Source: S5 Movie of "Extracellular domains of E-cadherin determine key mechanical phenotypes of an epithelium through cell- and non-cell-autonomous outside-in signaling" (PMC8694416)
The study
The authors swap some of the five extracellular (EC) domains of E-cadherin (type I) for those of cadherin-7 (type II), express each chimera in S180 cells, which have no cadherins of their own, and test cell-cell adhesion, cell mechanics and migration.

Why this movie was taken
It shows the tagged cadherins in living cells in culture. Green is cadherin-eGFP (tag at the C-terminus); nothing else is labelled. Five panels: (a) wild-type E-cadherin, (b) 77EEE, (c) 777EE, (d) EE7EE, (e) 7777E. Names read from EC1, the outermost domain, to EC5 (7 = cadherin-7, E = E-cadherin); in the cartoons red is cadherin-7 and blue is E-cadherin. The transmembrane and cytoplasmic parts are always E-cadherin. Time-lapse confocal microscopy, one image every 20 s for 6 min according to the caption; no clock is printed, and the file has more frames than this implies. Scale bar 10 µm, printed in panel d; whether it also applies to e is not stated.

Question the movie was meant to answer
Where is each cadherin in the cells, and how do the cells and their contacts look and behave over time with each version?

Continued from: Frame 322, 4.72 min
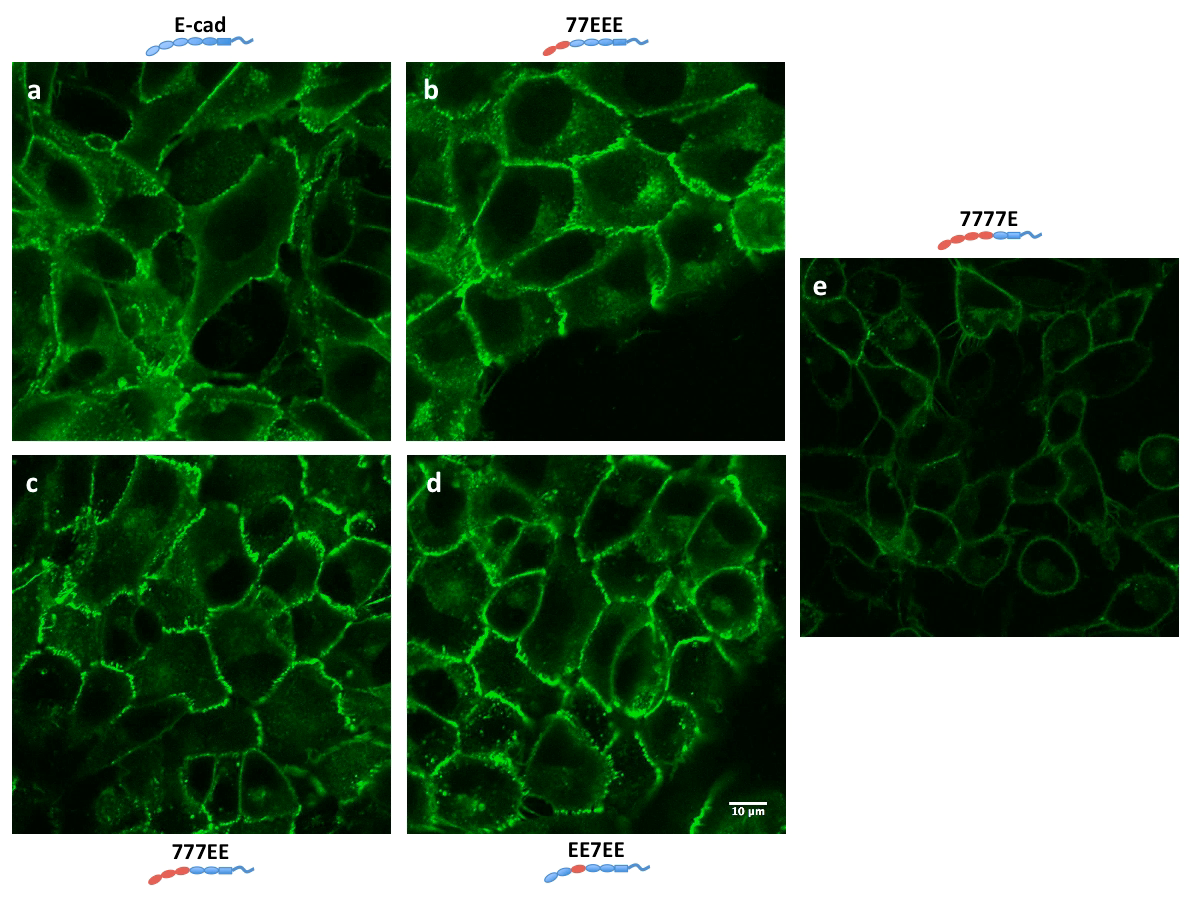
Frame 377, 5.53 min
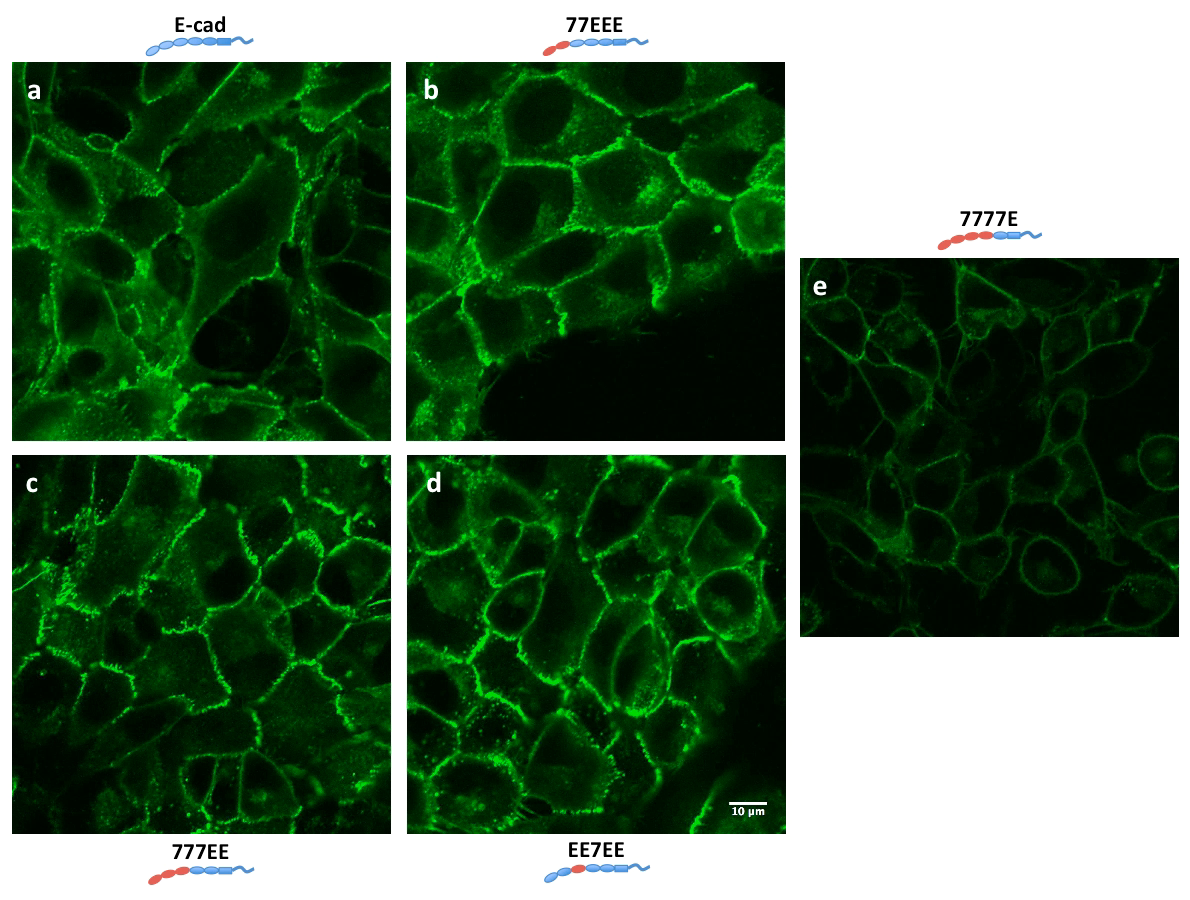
The wild-type E-cadherin cells keep their neighbours, but the toothed, radiating fringe where several crowded cells meet becomes sparser, even after allowing for bleaching. Clusters may be dispersing into the neighbouring borders or moving out of the focal plane. The cadherin-rich body beside the nearby thick contact stays distinct, which favours a long-lived structure such as a large endosome or membrane fold over a passing vesicle. The round body does not return to the opening beside the large central cell, which widens slightly further.

The 77EEE cells keep fine spikes beyond their open margin, changing in shape and direction while the thick junctions behind hold. This looks like continuing turnover of actin-driven protrusions rather than a new burst. The contact zipped up around the rounded cell persists.

777EE and EE7EE cells still keep their main serrated junctions, with only small shifts in puncta and edges.

7777E cells remain separated where their contacts opened, with strands still spanning the gaps. The small round body beside a rounded cell fades almost away, probably by leaving the focal plane. Cadherin stays in thin outlines, so more than five minutes of membrane movement has produced no visible thick junction. Whether this reflects weaker bonds, poorer clustering or lower expression remains unresolved here.

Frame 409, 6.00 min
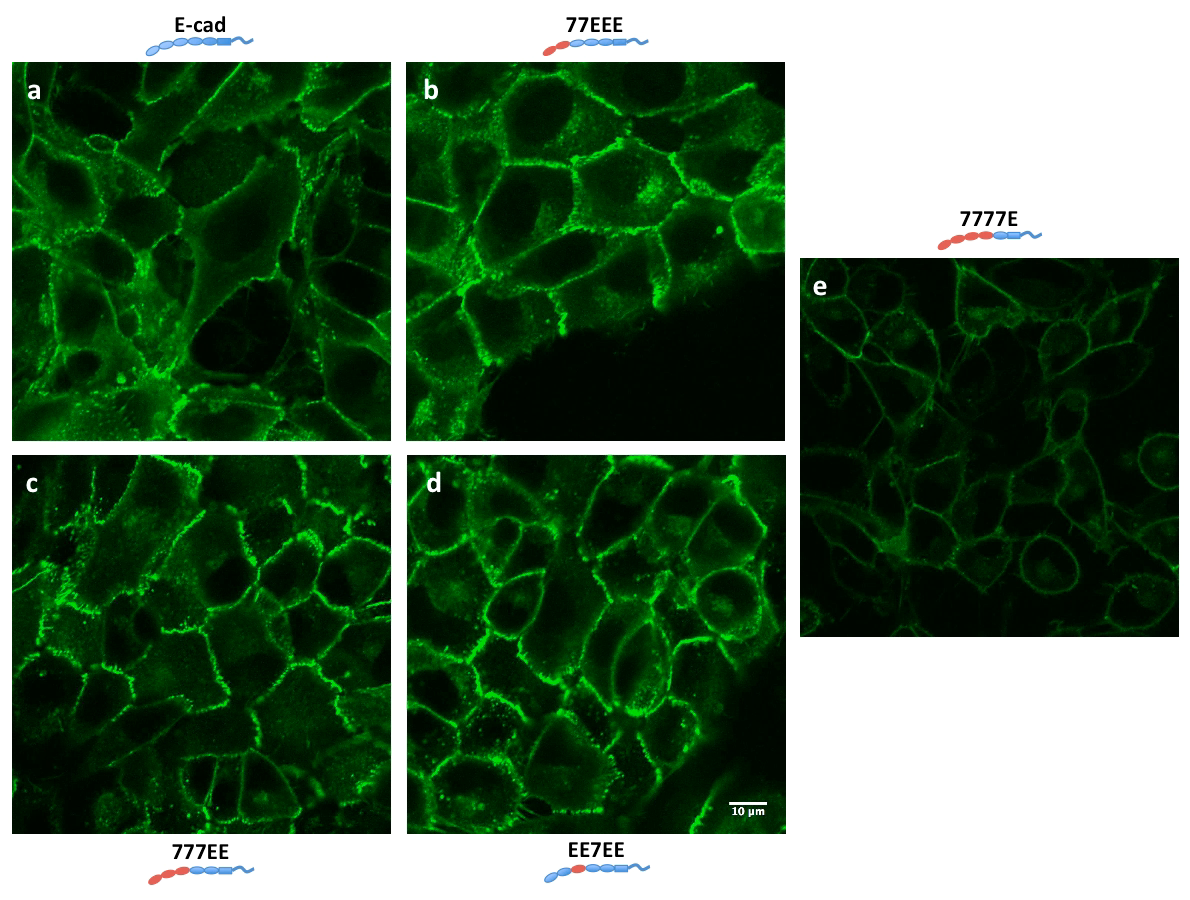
The cells end the movie with their contact layouts intact in every version but 7777E, where several contacts have thinned to strands.

77EEE cells lose most of the spikes beyond their open margin, leaving a smoother edge with thick junctions behind it, including the closed contact around the rounded cell. Protrusions have probably retracted, though a small focal shift could mimic it.

Wild-type E-cadherin cells keep the cadherin band beside the large central cell at the same width, while the opening at its end stays free of the round body and grows a little more. The radiating fringe among the crowded cells shrinks further, and the cadherin-rich body beside the thick contact persists, its signal slightly lower. Contacts here are thus being redistributed rather than lost.

777EE and EE7EE cells retain their serrated junctions.

7777E cells change outline again: an elongated upper cell becomes more oval, and a more complete outline appears in the lower corner. Cortical tension may be rounding them, but several changing together also suggests a different focal height. The spindle-shaped and wedge-shaped cells have not re-formed their contacts. Their cadherin still builds no thick junction, so the main contrast lasts the whole movie; adhesion strength itself was not measured here.

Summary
S180 cells make no cadherins, so the introduced protein supplies any cadherin at their contacts. From other work, EC1 does most of the binding across the gap, ectodomain cis contacts support clustering [PMC7505656], and the shared tail links to actin through catenins.

At 0.00 min, wild-type E-cadherin forms beaded, locally thick borders with many cytoplasmic puncta. 77EEE, 777EE and EE7EE gather into thicker, often serrated junctions, whereas 7777E forms thin outlines even around rounded cells.

Those differences last to 6.00 min. The first four versions keep their neighbours. 7777E cells do not: between about 0.8 and 3.5 min a spindle-shaped cell retracts its tip by roughly its own width (about 11 µm if the scale bar applies), a wedge-shaped cell draws in its tail, and a tapered contact opens, each leaving fine fibres. Wild-type cells keep a band beside a large cell, while a round body stays in the opening at its end, apart from one brief absence, until it fades near 4.25 min; the opening widens from about 22 to 41 µm², and a radiating fringe shrinks by about 40%. 77EEE cells turn a serrated patch into a continuous contact around a rounded cell, and send spikes beyond their margin throughout, most at 2.5–3.1 min. Actin-driven protrusion and contraction probably drive these changes, though focal shifts could contribute.

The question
The movie partly answers the question. Every version reaches the cell periphery. Wild-type E-cadherin occupies beaded contacts and puncta; 77EEE, 777EE and EE7EE concentrate in thick, persistent junctions; 7777E stays in thin outlines, builds no visible thick contacts, and its cells lose some contacts. Comparing 0.00, 2.37 and 6.00 min shows this best; 1.59 and 3.18 min add the course of the 7777E retractions. Lasting junctions do not show that individual molecules stay put. Each panel holds 21–22 distinct images of one field; unmatched expression, possible focal drift and uncertain scale for 7777E limit comparison. Adhesion strength and mechanics are not measured, and six minutes shows little about migration.

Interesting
1. Thick junctions are present with 777EE but absent with 7777E, which differ only in EC4. E-cadherin EC4 may support clustering, or the longer cadherin-7 block may disrupt it. The contrast is clear, the cause uncertain. Test EEE7E and 777EE/7777E cells sorted for equal surface expression, imaged at identical settings.

2. In 7777E cells, three contacts open within a few minutes, yet thin fibres keep bridging the gaps. Weakly clustered cadherin may hold at a few points, or the fibres may be stuck to the substrate. Confidence that the cells retract is high, in the cause low. Image a membrane marker and actin in z-stacks, and test calcium removal and myosin inhibition in expression-matched cells.

3. In 77EEE cells, a serrated patch condenses, one part ending as a compact spot, while the rest spreads into a continuous contact that closes a small gap by about 5 min. Clusters may be recycled from tensed patches into zipping contacts. Confidence is moderate, because this is one contact in one plane. Photoactivate cadherin in the patch and follow it, with and without endocytosis inhibition.

